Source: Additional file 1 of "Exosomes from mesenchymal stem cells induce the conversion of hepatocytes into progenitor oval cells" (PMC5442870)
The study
The authors isolate primary hepatocytes from Balb/c mouse liver by two-step perfusion, culture them on type I collagen, and test how factors released by mouse bone marrow mesenchymal stem cells (MSCs), including exosomes, affect them.

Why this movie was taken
It is the treated culture in a time-lapse pair. The hepatocytes are given MSC conditioned medium (CM): low-glucose DMEM with 0.5% serum, left on MSCs for 3 days, then passed through a 0.22 µm filter. The MSCs themselves are not in the dish. The companion movie, Additional file 2, shows hepatocytes in control medium that was never on MSCs. This is a single greyscale view with no fluorescent marker; it looks like phase contrast, but the paper does not name the optics. The label in the first frame reads "mMSCs CM 0~12 days" (mMSCs = murine MSCs). The frame interval is not stated, no running clock is visible in the first and last frames, and no scale bar is given.

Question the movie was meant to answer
Does the morphology of individual hepatocytes change during 12 days in MSC conditioned medium, and if so, how and when?

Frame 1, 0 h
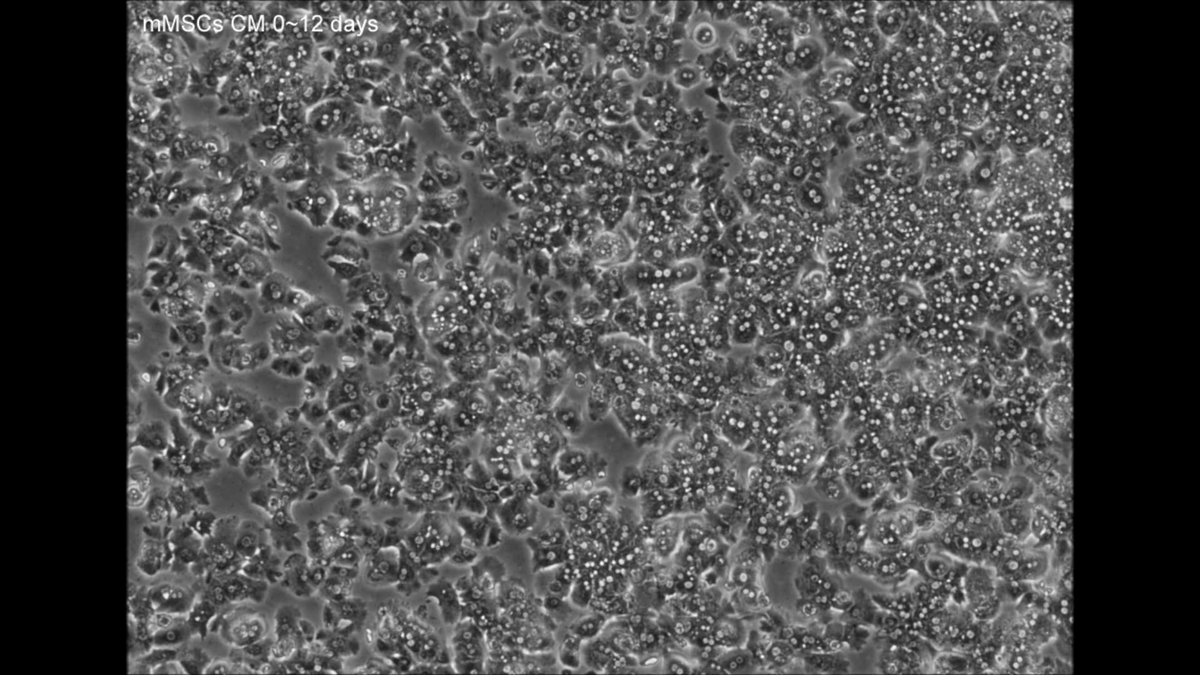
Primary mouse hepatocytes have attached to collagen and spread into a patchy epithelial sheet, the starting point for 12 days in medium conditioned by MSCs. In the liver these cells are polygonal, often binucleate, and polarised, with bile canaliculi sealed between neighbours by tight junctions. Isolation by perfusion breaks those contacts. In other cultures on stiff collagen, mouse hepatocytes keep a belt of actin for about a day, then spread, reorganise their actin and switch on mesenchymal genes through FAK and Src, even without added TGF-β (PMC3598962). Because no MSCs are present, the test is whether their soluble factors and vesicles alter that course; the control movie is needed to separate their effect from culture itself.

At this point most cells are flat and adherent, with round nuclei, some paired within one cell, and few are rounded up. Where cells border bare collagen, their margins are jagged, which fits either active spreading or partial retraction; one frame cannot tell which. The more crowded side is packed with bright round bodies. Many are paired and of nuclear size, so they are probably nuclei of binucleate cells, while the smaller points are probably lipid droplets. Clear, continuous canaliculi are not evident, so polarity seems incompletely restored. Open gaps leave the less crowded cells room to spread or migrate.

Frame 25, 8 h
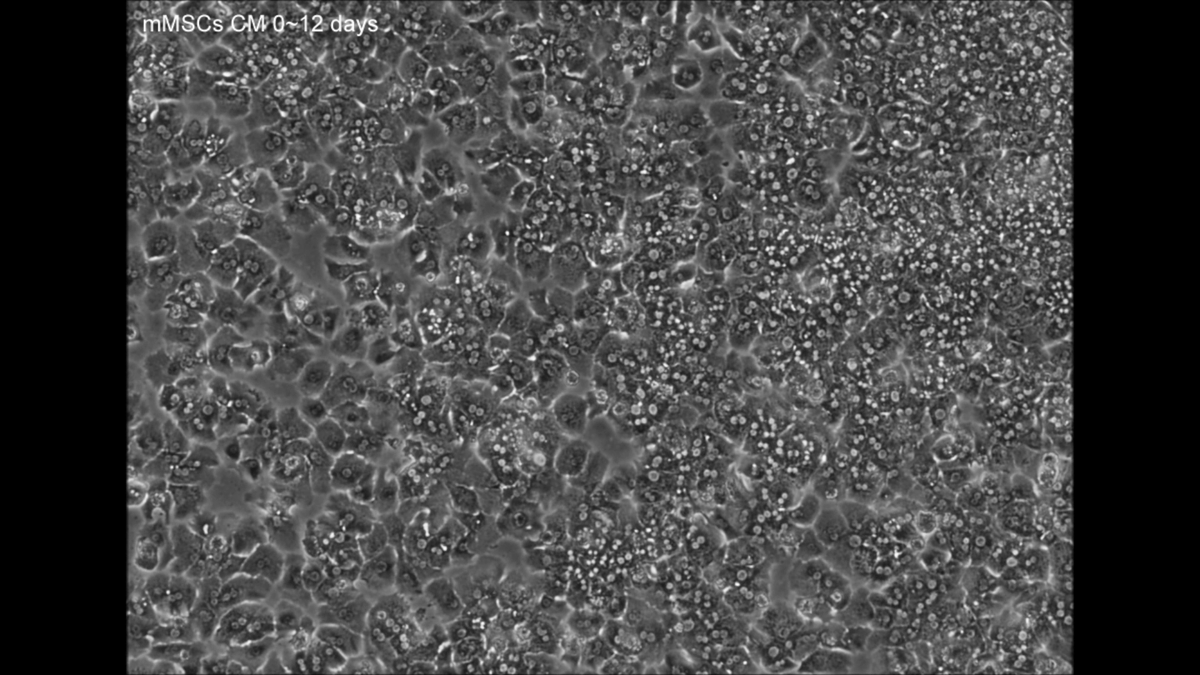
The hepatocytes are still spreading and are re-forming an epithelium. The jagged margins smooth out, mostly within the first 4 h, as neighbours meet along straighter, polygonal borders. Most gaps narrow or close, although a few pockets of bare collagen remain. This settles the earlier ambiguity in favour of spreading over net retraction. Integrin-driven lamellipodia probably advance over the collagen until cadherin contacts stop them and actin tension straightens the shared edges.

Thin bright lines now outline many cells. Some may be early bile canaliculi, but phase halos at cell edges look similar, so restored polarity is not shown. As the cells flatten, many of the bright round bodies resolve as rings with dark spots inside, often paired, as expected of nuclei with nucleoli. The crowded side reorganises less visibly.

Freshly plated hepatocytes commonly do this without MSC factors, so no effect of the conditioned medium can be inferred yet.

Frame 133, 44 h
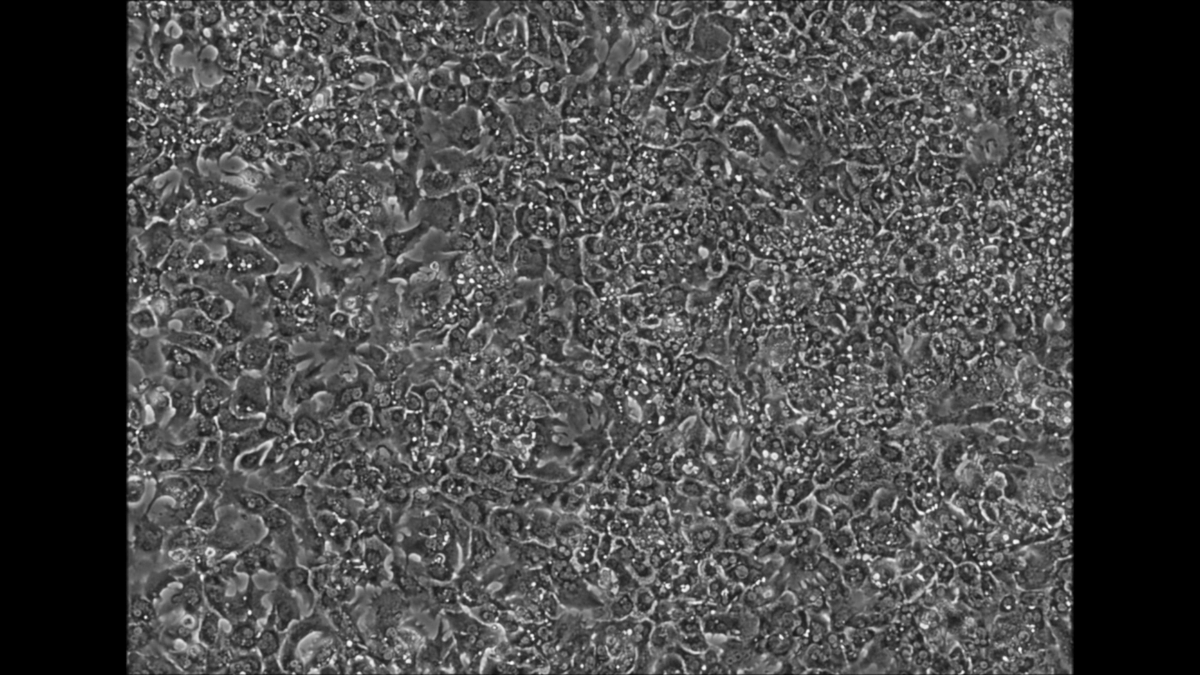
The hepatocytes pass from spreading into contraction: they close the last pockets, then begin to draw their margins back from one another. The pockets fill with thin, fan-shaped cell sheets, some streaked radially, and almost no broad open collagen is left by about 24 h. From about 20-26 h, smooth, bright-rimmed lobes appear between neighbours and persist to 44 h. They are probably small areas of collagen bared by curved, retreating margins. In the control movie, where cells border open collagen, the same lobes widen and join the open surface between pointed cell processes. Actomyosin pulling between fixed adhesions makes such concave edges; some of the smallest lobes could still be blebs. Some flat sheets may be contaminating non-parenchymal cells.

The straight polygonal borders of 8 h were transient: by 38-44 h winding bright lines ring many cells, including on the crowded side. The dense bright bodies there become less prominent, mostly nuclei losing contrast as the cells change thickness or focus. The winding lines could be canaliculi or raised, contractile edges.

There is no sign of widespread detachment. Mouse hepatocytes elsewhere remodel their actin from day 2 on collagen alone (PMC3598962), so MSC factors are not needed to explain this.

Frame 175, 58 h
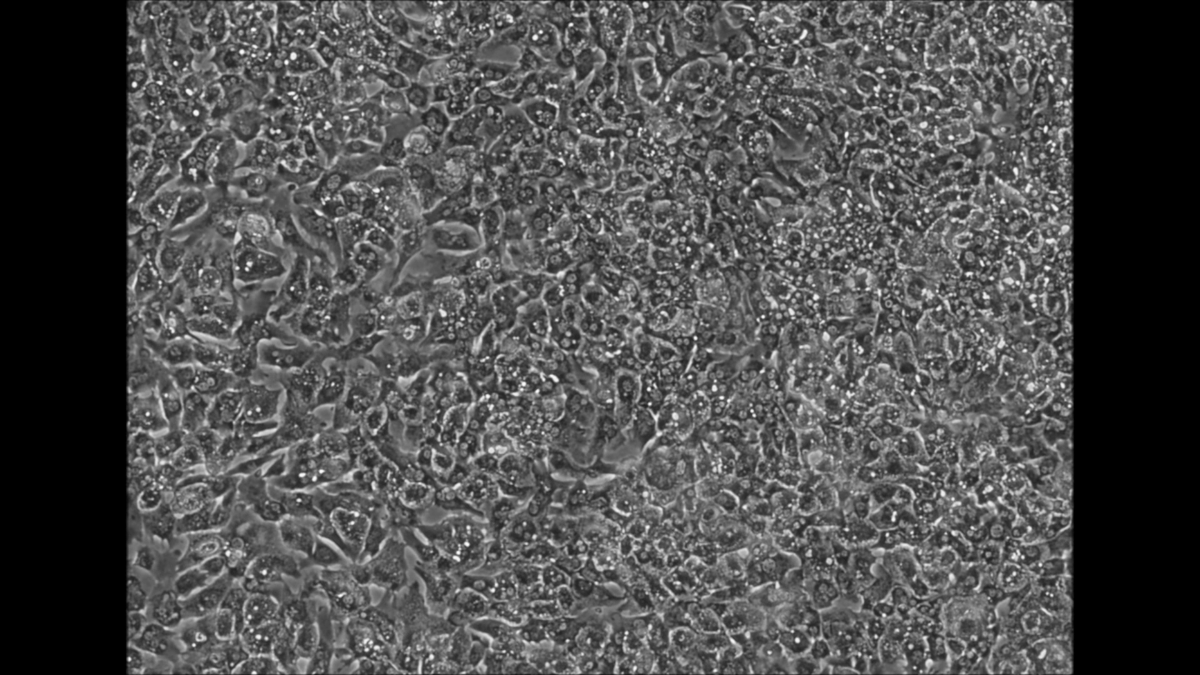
The hepatocytes on the less crowded side are now changing shape as individual cells, by pulling in their margins. Small openings between neighbours keep growing and reshaping: one beside a large cell appears by 46-48 h, is widest at about 52 h, is partly recovered by a cell process at 54 h, reopens by 56 h and is only a small triangle at 58 h. Opening and closing within hours suggests that contraction and respreading compete at each cell edge; ordinary blebs, which usually retract within minutes, would not last this long.

By 56-58 h many cells there stand out as granular, bright-rimmed bodies, some angular or elongated, separated by smooth openings and narrow processes. Their cell bodies are probably contracting through actomyosin while a few adhesions hold. The culture was apparently handled between 54 and 56 h, since the field shifts and changes more than usual, so the step at 56 h may look too sudden. This could be early dedifferentiation; mouse hepatocytes in ordinary oxygen spread and lose contacts by day 3 (PMC5517567).

The crowded side keeps its compact, epithelial packing, so local density probably limits remodelling. Widespread detachment is still absent, and the effect of MSC factors remains untested without a matched control.

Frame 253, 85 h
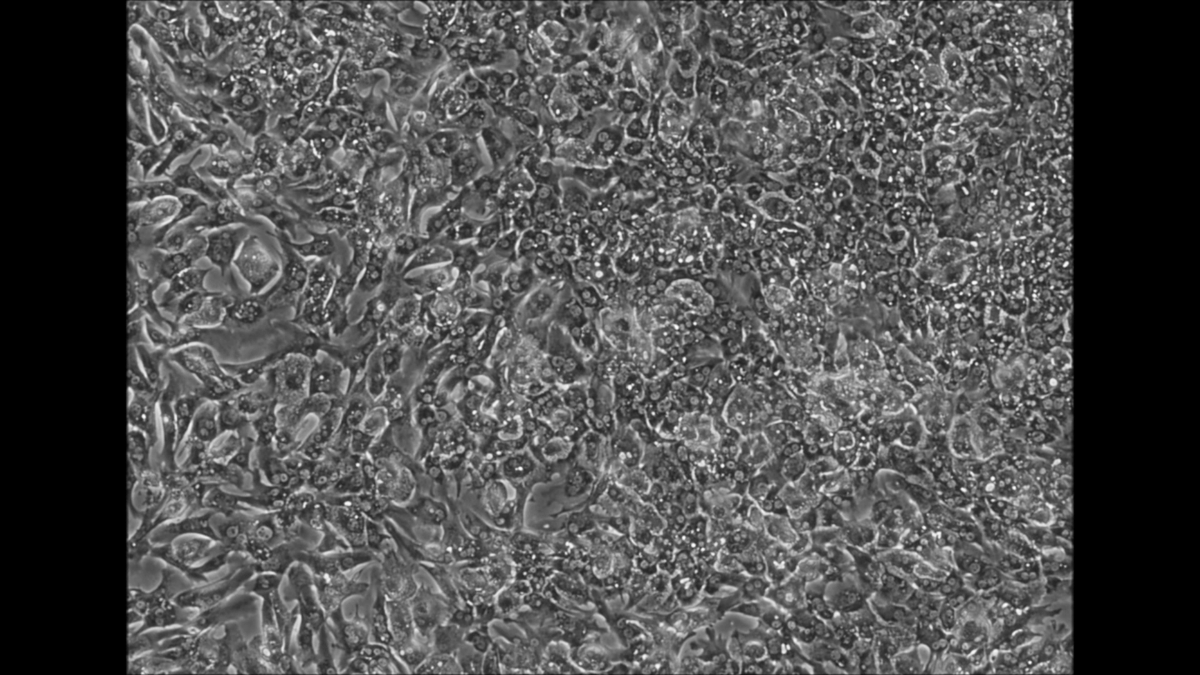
The less crowded side is turning from an epithelial sheet into a mixed layer, where elongated cells and slit-like openings surround compact, granular hepatocytes. The change is gradual and clearest from about 71-76 h; by 80-85 h narrow, granular cells lie in aligned streams, curve around granular islands and reach toward the middle. The smooth, bright-rimmed shapes between them are mostly bare collagen, so the streaming pattern comes from cells that have narrowed and pulled apart sideways while their ends stay attached.

The openings turn over within hours. One smooth area near the centre persists to 67 h, narrows by 71 h and is gone by 76 h, while others open nearby at 76-80 h and at 85 h. Cells therefore respread or crawl into gaps even as new ones form. A few dim, radially streaked areas are probably very thin cells. The elongated cells could be hepatocytes dedifferentiating through Src or TGF-β signalling, or stellate, endothelial or fibroblast-like contaminants; without lineage marking, neither is shown.

Most of the crowded side stays compact, with ringed nuclei, but bright-edged granular clusters appear near its border, probably piled-up or contracting hepatocytes. Density therefore seems to slow remodelling rather than block it.

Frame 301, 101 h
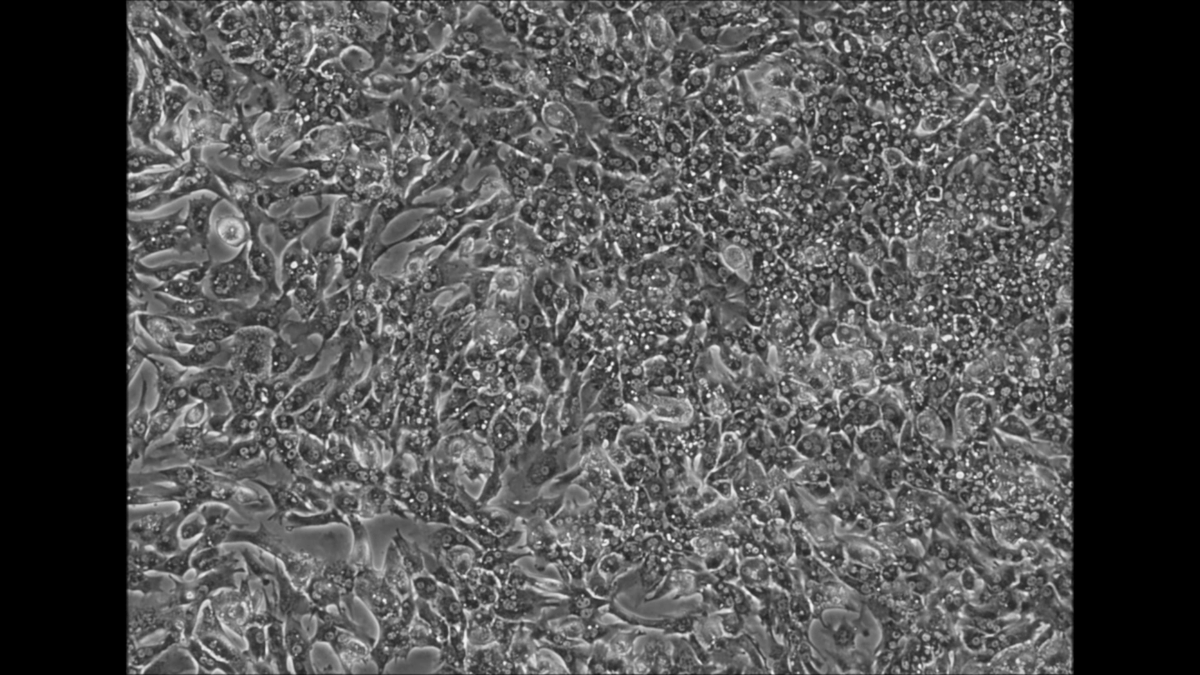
The mixed layer keeps remodelling as granular hepatocytes contract and the bare spaces around them open and close. On the less crowded side, one large, angular granular body shrinks gradually from 85 h, with a smooth space opening first along one edge and then all around it, and is ringed by 93 h. By 101 h it is small, round and bright within a tapered gap. Mitotic rounding usually lasts about an hour, and no daughters appear, so this is more likely actomyosin retraction or slow death.

Just below it, a broad space open at 85 h is crossed by thin cell processes and shrinks by about 93-95 h, and by 97-99 h a dim cell layer covers it. Farther down, openings widen and merge from 93 h, leaving one cell as a narrow bridge at 101 h. Gaps are therefore closing in one place while neighbours pull apart in another.

The field shifts at 101 h and changes more than usual, so handling may exaggerate that last step. The most crowded area stays compact and rich in ringed, often paired nuclei, with scattered bright droplets. Widespread detachment is still absent.

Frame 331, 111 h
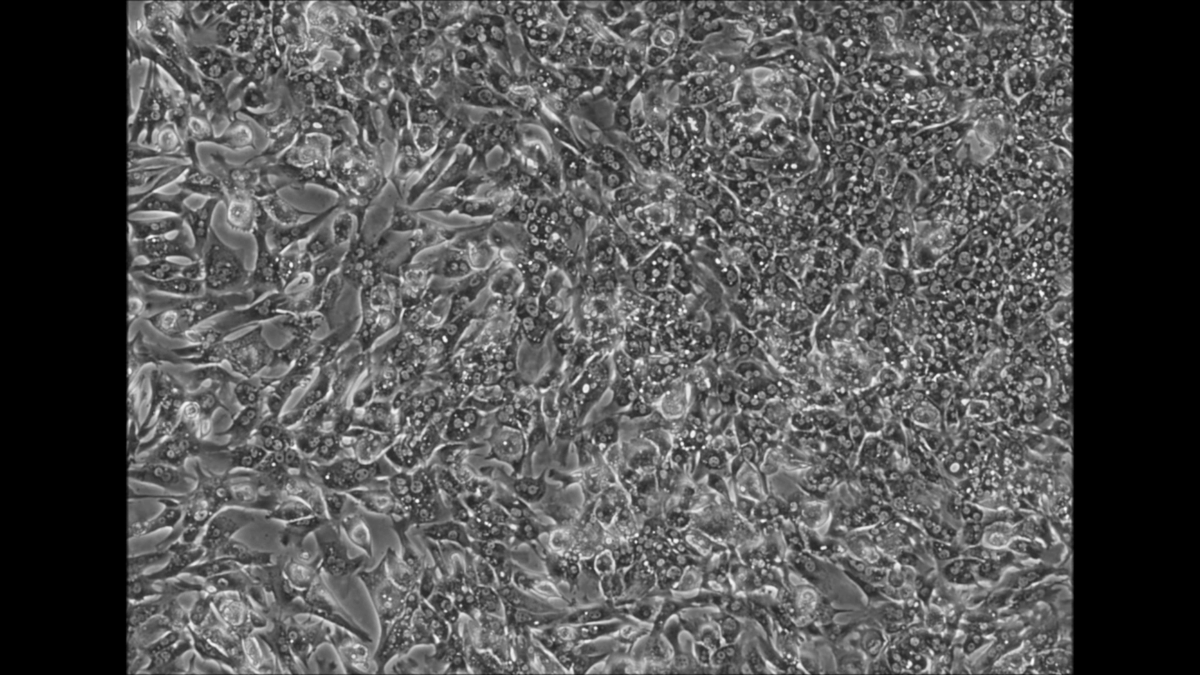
The elongated cells and the slits between them are extending between the compact hepatocytes, while individual granular hepatocytes keep contracting. From about 104 h, narrow openings and spindle-shaped cells extend through the upper centre and the border of the crowded side, and bright-edged granular patches enlarge or newly appear within that side. This supports density slowing remodelling rather than preventing it.

Near the centre, one elongated granular body compacts gradually into a smaller, rounded, bright-rimmed form by 111 h, probably through actomyosin contraction as its adhesions weaken. The rounded body noted at 101 h is still round 10 h later but now lies against one edge of its gap, which further argues against mitosis; slow death remains possible. Another bright, rounded cell stands out at 109 h but not at 111 h. That could be brief mitotic rounding, but the images are about 2 h apart and no daughters can be identified.

The lower gap also changes: the cell bridging it draws up from 103 h into a bright, lens-shaped body, probably because its end attachments gave way, and granular cells then crowd into part of the space. A second tapered opening widens beside it by 109-111 h. Most cells remain attached.

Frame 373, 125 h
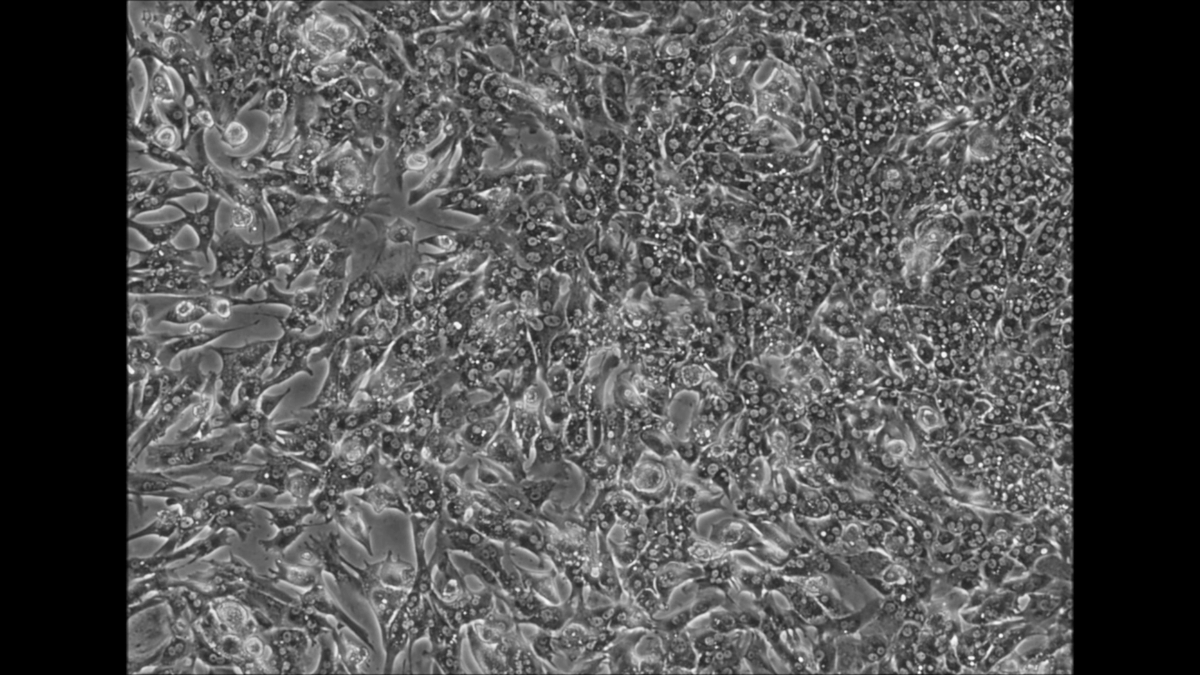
Hepatocytes on the less crowded side keep drawing apart, so narrow slits between them merge into broader gaps while individual granular cells round up. Smooth arms that radiate from one point at 111 h widen from 113 h and join into a star-shaped opening by 125 h. A small granular cell with a visible nucleus is stranded within it, and a dim, streaked area beside it is probably a very thin cell stretched across the collagen. The star shape fits neighbours retracting from a shared corner, with actomyosin tension pulling each concave edge outward.

Toward the lower centre, granular bodies gain smooth, crescent-shaped gaps along their margins by 115 h and become rounder and bright-rimmed through 125 h. Pleats radiating from one of them at 115-123 h probably mark tension on its remaining attachments, or on a neighbour's sheet.

The rounded body followed since 101 h turns smaller and granular after about 120 h, which favours degeneration over division. Within the crowded side, a granular patch condenses from about 118 h and elongated processes appear nearby, yet most neighbours stay compact. Retraction and loss thus remain local, with no sheet-wide detachment.

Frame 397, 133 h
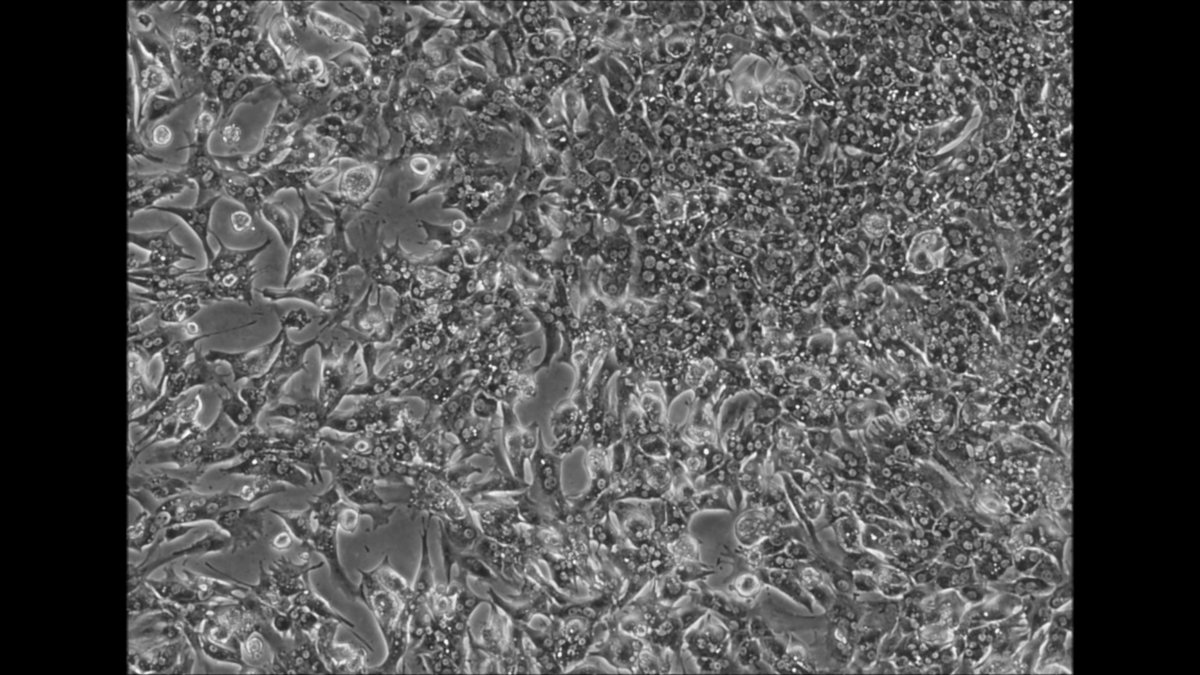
Hepatocytes on the less crowded side are pulling apart faster, and the layer is opening into broad gaps. Near the centre, spindle-like cells give way by 128 h to a long smooth area, which persists to 132 h and is wider and lobed at 133 h, while a crescent just below it is lost by about 129 h. The star-shaped opening loses the thin cell cover along one side and its stranded granular cell, leaving uniform collagen by 133 h. Several gaps now have sharp bright borders, fine dark cell processes crossing them and small rounded cells in or beside them, as expected when actomyosin tension outruns adhesion and only a few attachments hold.

Broad open collagen covers about 3% of the less crowded side at 133 h, roughly three times its extent at 125 h, but only about 0.2% of the crowded side. Within that side, one granular patch condenses from about 129 h into a rounded, bright-rimmed body, probably contracting or dying cells, while most neighbours stay compact.

Much of the field changes abruptly between 132 and 133 h; a recording gap or medium change could exaggerate that speed.

